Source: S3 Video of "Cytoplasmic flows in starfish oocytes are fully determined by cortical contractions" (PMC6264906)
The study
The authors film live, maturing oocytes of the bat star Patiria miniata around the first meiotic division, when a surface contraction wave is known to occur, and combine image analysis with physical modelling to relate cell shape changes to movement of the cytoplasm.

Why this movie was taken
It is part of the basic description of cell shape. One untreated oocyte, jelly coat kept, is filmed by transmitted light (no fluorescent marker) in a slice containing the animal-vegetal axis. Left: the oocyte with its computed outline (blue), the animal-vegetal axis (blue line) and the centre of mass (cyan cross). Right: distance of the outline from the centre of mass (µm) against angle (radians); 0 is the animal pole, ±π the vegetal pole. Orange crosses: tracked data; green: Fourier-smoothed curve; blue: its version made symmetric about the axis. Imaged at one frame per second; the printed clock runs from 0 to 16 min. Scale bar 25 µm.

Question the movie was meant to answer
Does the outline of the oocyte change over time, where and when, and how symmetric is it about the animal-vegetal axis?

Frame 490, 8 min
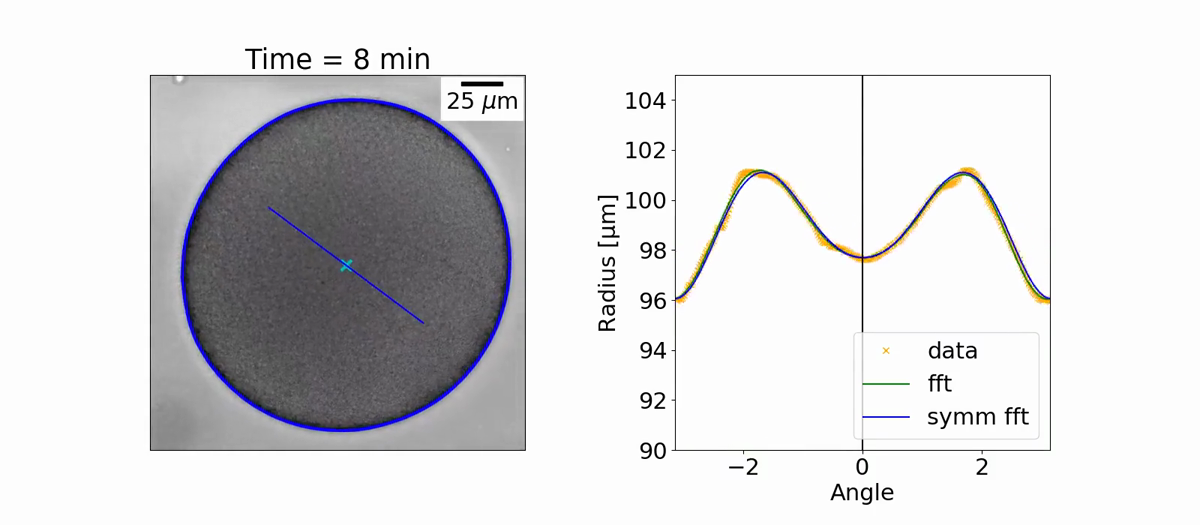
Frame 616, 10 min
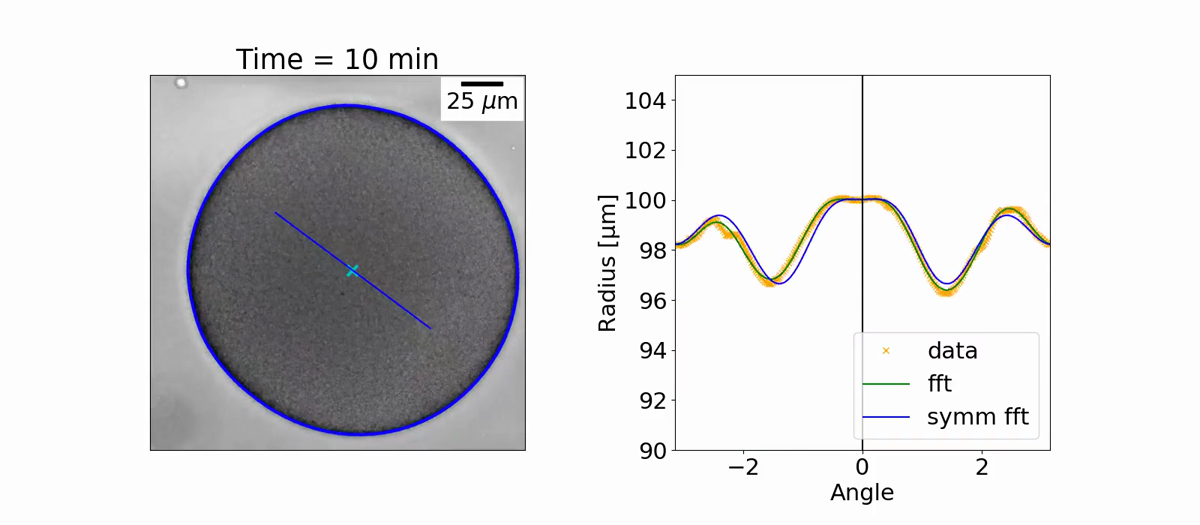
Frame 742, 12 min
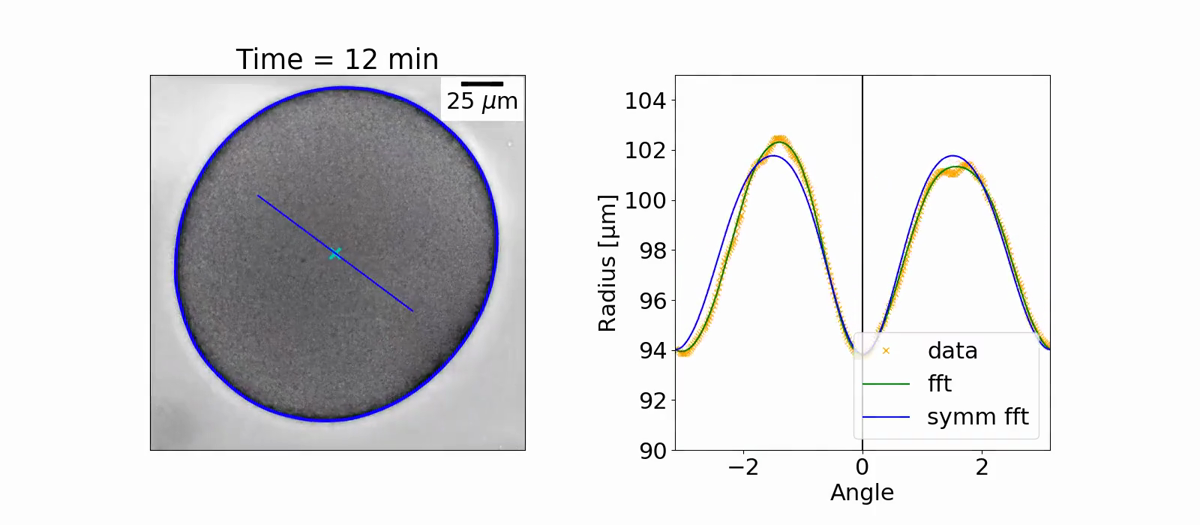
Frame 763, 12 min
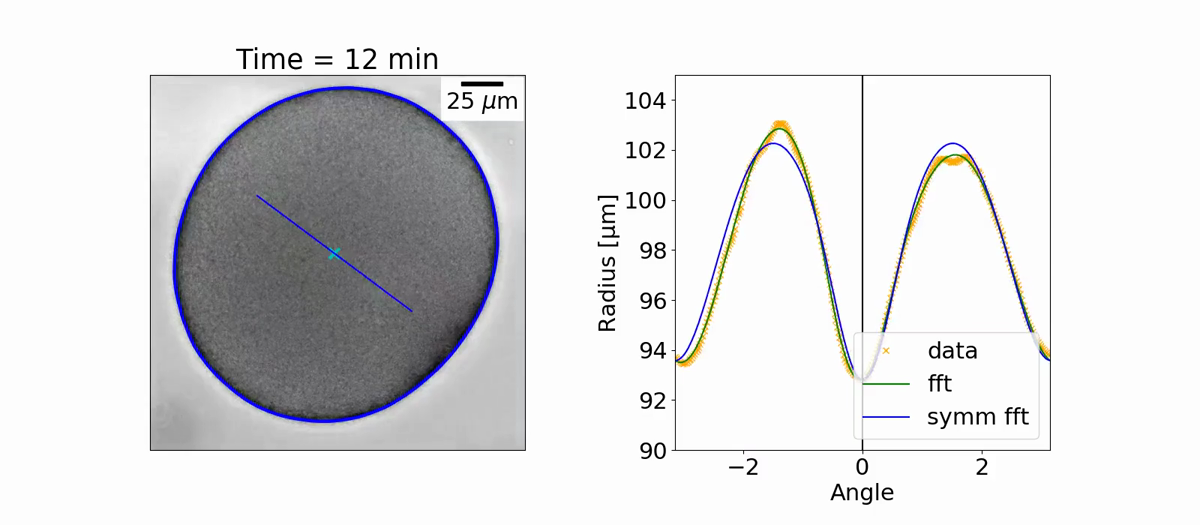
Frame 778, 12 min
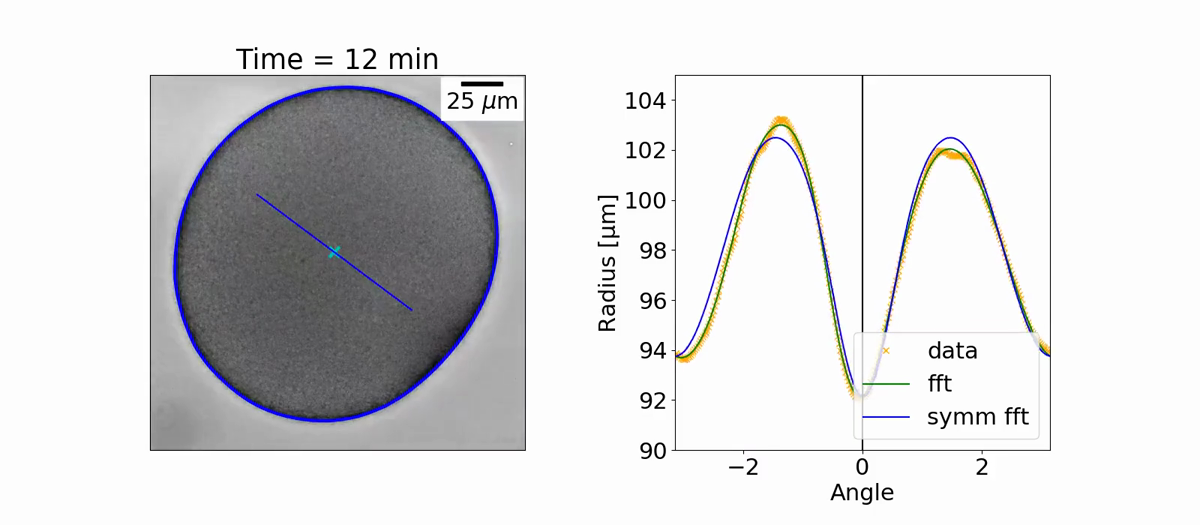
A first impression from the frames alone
The contraction band may advance at constant speed along the axis, not along the surface. Seen, read by eye from the curves (about ±0.1 rad): the flattening is still at the vegetal pole at frame 514. The dip then lies near ±1.9–2.0 rad at frame 571, ±1.6 at 600, ±1.3 at 628, about 1.1 at 657, about 0.7 at 686, and at the animal pole by 714. Along the surface this is fast, then slow around and just past the equator, then fast again. Projected on the axis (R cos angle), each step of about 28 s covers roughly 0.2–0.35 R, close to uniform at about 1 µm/s. Inference: a flat front sweeping through the cytoplasm, such as a Cdk1 threshold crossing in an axial gradient, would look like this. A self-propagating cortical wave would more simply keep constant surface speed. The notes give one speed for the bulge only and do not test this.

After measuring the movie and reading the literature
Radius dip cannot show how wave travels
The dent that sweeps over a maturing starfish egg seems to slow at the equator, but a simple shape model gives that impression whether the contraction moves steadily along the surface or steadily along the pole-to-pole axis, so the dent's path in this one movie cannot tell the two apart.

As a starfish oocyte finishes its first meiotic division, a belt of cortical contraction travels from the vegetal to the animal pole. The first reader followed the dip in the outline's radius and saw it hurry, linger at the equator, then hurry again. Projected on the axis this looked like constant speed, as from a flat front in the cytoplasm.

No reporter or deformed oocyte was available, so the cause is untested. What is seen comes from one wave in one oocyte. The dip positions are right to about 0.1 rad, and the flank-averaged dip moves at 8.8 mrad/s at the equator and 13.8 on the animal side. The axial uniformity is loose, 0.75 to 1.88 µm/s on the left flank. Raw fits lean slightly to axial speed: three of three for the radius dip, two of three for local curvature.

That lean cannot carry the conclusion, because the minimum of the radius does not sit above the contracting belt. The egg responds mostly in its broadest deformation, which draws the dip toward the equator. In a simple tension-shape model, a belt at constant surface speed gave a dip that fits axial speed better at three of three widths, and so did a belt at constant axial speed. Real data resemble both. Curvature is a better landmark, but in the simulation it too leans to axial for two of three widths under true surface motion.

When the model's response is included, curvature leans the other way: constant surface speed is better in 4 of 6 settings for this oocyte, 14 of 18 for S6 and 15 of 18 for S11. I give this little weight. Settings within a cell are not independent, the margins are mostly small, the S6 and S11 fits are poor, and in a narrower angular window this oocyte's flank mean is tied while its left flank prefers axial at all five widths. Flanks disagree, so neither law is established.

The source paper already plots the pattern: a sigmoid in its deformation kymograph and a straighter band in curvature. Its model moves a Gaussian belt linearly in angle (S3 Fig) and reproduces the curvatures. Its 24-oocyte figure shows single time points and cannot test speed. The suggested cause, a Cdk1 threshold in a gradient from the nucleus, is the published conclusion of the 2017 study, which also reports one speed per wave and its scaling with axis length. Only the surface-versus-axis comparison was not found there.

I conclude that the equatorial slowing is real in the radius curve but is not a valid measure of wave speed. Constant axial speed is unsupported, not excluded. A Rho or Cdk1 reporter tracked along the cortex of elongated oocytes would decide.

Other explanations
1) True constant axial speed (flat cytoplasmic front). For: raw radius dip 3 of 3 and raw K2 2 of 3 in S3; left-flank modelled fit in the narrow window. Against: both motions predict the raw preference; right flank favours arc at 5 of 5 widths in both windows; axial speed varies 2.5-fold on the left. About 12%.
2) Neither speed constant; a front set by a non-linear cyclin B-Cdk1 gradient. For: published overlay of the curvature kymograph on a cyclin B isoline, unequal flanks here. Untested here. About 30%.
3) Digitising or Fourier artefact. Against: residual 0.12 µm, and the paper's Fig 3C shows the same sigmoid. Under 3%.
4) Even a proven axial speed would not by itself identify a cytoplasmic threshold, since a gradient readout can yield many speed laws (inference).

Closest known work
Nearest: PMC5636809 (Bischof 2017, opened). Speed 42.4 ± 7.9 µm/min (n=55) from perimeter-curvature kymographs; a band moved at constant speed qualitatively reproduces the shapes; the front is guided by a cyclin B-Cdk1 gradient; speed scales with animal-vegetal distance. Same: the proposed mechanism is already its conclusion. Left over: only the arc-vs-axial comparison and the landmark bias, which I did not find in the text read. PMC6264906 (opened): constant angular speed as model input. PMC11237086, PMC7314552, PMC8484676, PMC9206115: search results only, not opened.

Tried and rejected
Unmasked digitising (legend contamination). Baseline-subtracted radius and curvature (distorted in S6). First S11 ridge hit its step limit and gave a falsely perfect line; redone. S12 actin and myosin: vegetal signal at about 4-6 min, animal at about 8-10 min, but flank tracking failed. My earlier statement that arc beats axial at every width is withdrawn: it held for the S3 flank mean in the wide window only.

